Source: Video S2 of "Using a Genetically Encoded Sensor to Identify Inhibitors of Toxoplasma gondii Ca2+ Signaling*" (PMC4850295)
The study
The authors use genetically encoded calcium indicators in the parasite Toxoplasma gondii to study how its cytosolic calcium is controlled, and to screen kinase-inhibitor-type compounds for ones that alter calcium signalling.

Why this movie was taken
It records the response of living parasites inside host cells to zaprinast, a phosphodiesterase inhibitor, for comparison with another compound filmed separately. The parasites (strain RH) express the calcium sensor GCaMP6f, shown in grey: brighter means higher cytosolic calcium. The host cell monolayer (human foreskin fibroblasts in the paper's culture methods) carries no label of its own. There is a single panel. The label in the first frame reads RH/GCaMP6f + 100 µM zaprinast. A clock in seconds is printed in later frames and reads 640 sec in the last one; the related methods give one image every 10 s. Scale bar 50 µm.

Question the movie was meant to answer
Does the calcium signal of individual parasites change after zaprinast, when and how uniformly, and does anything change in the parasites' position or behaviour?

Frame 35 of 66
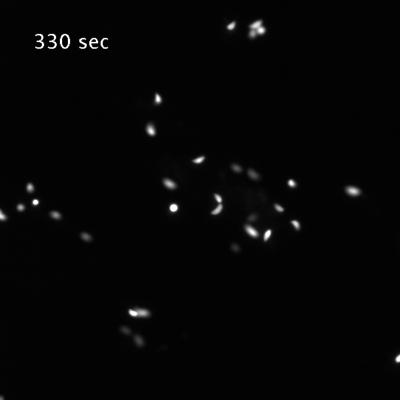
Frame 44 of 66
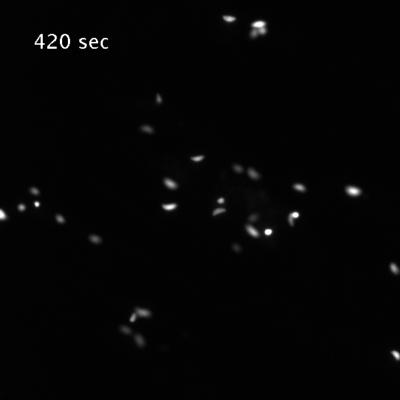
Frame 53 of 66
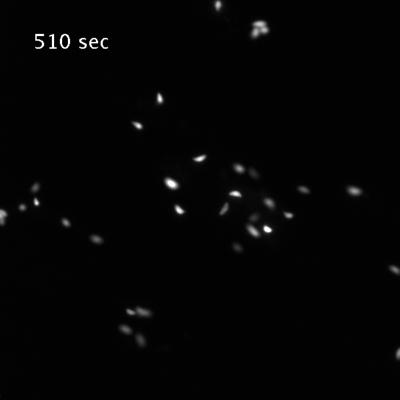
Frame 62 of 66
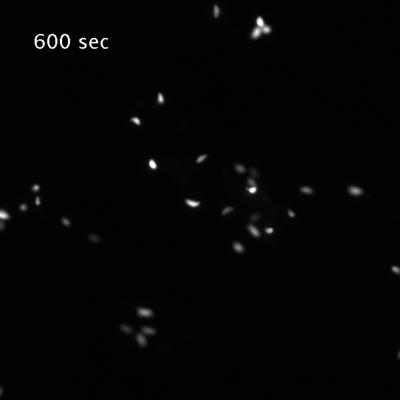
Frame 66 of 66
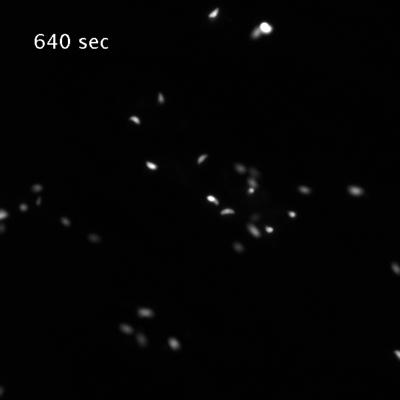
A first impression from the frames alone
A parasite that had gone quiet restarts repeated calcium pulses without moving. Seen: this cell glided, then faded and stopped by about 270 s and stayed dim and flat for about three minutes. It then brightens roughly threefold at 460, 550 and 590 s with no clear change of position or outline, while its neighbours do not follow. The first pulse rises within one interval and decays over about 40 s. Known: tachyzoites can show calcium oscillations and take up external calcium after stores empty. Inference: renewed release or entry in a cell whose motor stays off, or which is already inside a new host cell. The intervals are irregular, so this is not yet a rhythm.

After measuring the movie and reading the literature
Stopped parasite fires repeated calcium pulses without moving
Minutes after a calcium-raising drug made Toxoplasma parasites leave their host cells, one parasite that had crawled away, dimmed and stopped lit up more than threefold three times without moving, the only one of nine motionless parasites to do so that strongly.

Two tests that the wider story needs cannot be run: nothing in this movie marks inside versus outside, and there is no calcium-insensitive reference. What follows is one parasite's behaviour.

Zaprinast drives Toxoplasma out of its host cell on a strong calcium surge. This parasite glides about 12 µm between 220 and 280 s, dims while moving, and stops. It stays dim and steady for about 160 s, at 47 ± 2 grey levels. It then brightens 3.6-fold at 460 s, 3.2-fold at 550 s, 3.6-fold at 590 s and 2.3-fold at 630 s. The first pulse rises within one frame and is nearly gone 40 s later.

The obvious artefacts fail. Total light rises as much as peak brightness. Blurring the bright image until it is as dim as the quiet one doubles its width, which the real cell does not show. Against the still parasite beside it, it moves at most 0.4 pixel per frame, though some of that creep lies near the second pulse. That neighbour stays flat throughout. I take the pulses as calcium transients (about 95%).

How common is it? Of nine parasites that stay still, one exceeds threefold, three reach twofold, and two hardly change. Traces of other still cells are not in step with it. Three cells were followed through gliding, dimming and stopping; the other two, from the lower-left vacuole, later rise about 2x and 1.9x. That hints at a shared tendency and no more, since several still cells flicker by similar amounts. In the Enh1 movie, parasites that have not left their vacuoles also pulse repeatedly, 17 of 75 sampled spots at least twice, so pulsing without movement is not unusual in itself.

The setting is inference. Dimming in a short run followed by lasting arrest suits entry into a new host cell (about 55%); a stalled outside parasite remains possible. Store release, calcium entry and a need for zaprinast are untested.

The paper uses this movie for the first peak only. Fig. 6B blanks zaprinast traces at egress, and Figs 1, 4 and 7 plot no late single-parasite signal. Papers I opened tie calcium oscillations to moving parasites; two classic papers were not available to me. What is left as new is pulses returning in a freshly stopped parasite, from one strong case. A red reference protein with inside-outside staining, with and without external calcium, would settle it.

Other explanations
1. Focus or z-movement: about 3%. Blur control, integrated light and stable width are against.
2. Another parasite crossing: about 1%. Same ellipse and centre; none seen arriving.
3. Lamp or display gain: under 1%. (254,231) is flat through every pulse (1.09x).
4. Setting: outside, attached and stalled: about 35%. No surface stain; not excluded.
5. Setting: damaged or dying: about 10%. Against: recovery after each pulse, intact outline. No death dye.
6. Drug-independent spontaneous pulsing: not testable, no vehicle movie.
7. 'Motor stays off': shown only as no translation; spinning about the long axis or conoid movement cannot be seen at about 0.5 µm per pixel and 10 s.

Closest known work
Nearest opened: PMC4850295 (source): repeated fluxes in still intracellular parasites with Enh1, without egress. What is left as new: the same kind of pulses after zaprinast, egress and arrest, strongly in one cell.
PMC8683080 (passages read): GCaMP6f oscillates in motile bradyzoites; cites Lovett and Sibley 2003 for gliding tachyzoites. Differs: there it accompanies movement.
PMC12611264 (passages read): cites Borges-Pereira 2015 for oscillations in motile tachyzoites and in permeabilised host cells; no freshly stopped parasite in the passages read.
PMC6168857 (passages read): oscillations during gliding; later invasion steps considered calcium independent.
PMC5349149 (passages read): mainly plate-reader averages of intracellular parasites.
PMC10653799, PMC9436145, PMC9839348: keyword passages only, nothing on this.
Lovett and Sibley 2003 and Borges-Pereira 2015 did not come up in the searches and were not read; either may already show it.

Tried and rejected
'Several settled parasites do this' was narrowed after a count: ≥3x in 1 of 9. First tracking slid onto the neighbour at 450-460 s and was replaced by masked Gaussian fits. Control trace '26' in a check jumped to another cell and was not used. Automatic links for moving cells in a check were not used; cells tracked only from 330 s or later, or moving over 0.5 px per frame, were left out of the nine. Fits at 230-250 s are disturbed by a neighbour. A rhythm was rejected: intervals 90, 40, 40 s. The turn of axis on stopping was dropped as evidence of entry, because the 270 s fit is of a blurred, drawn-out shape.

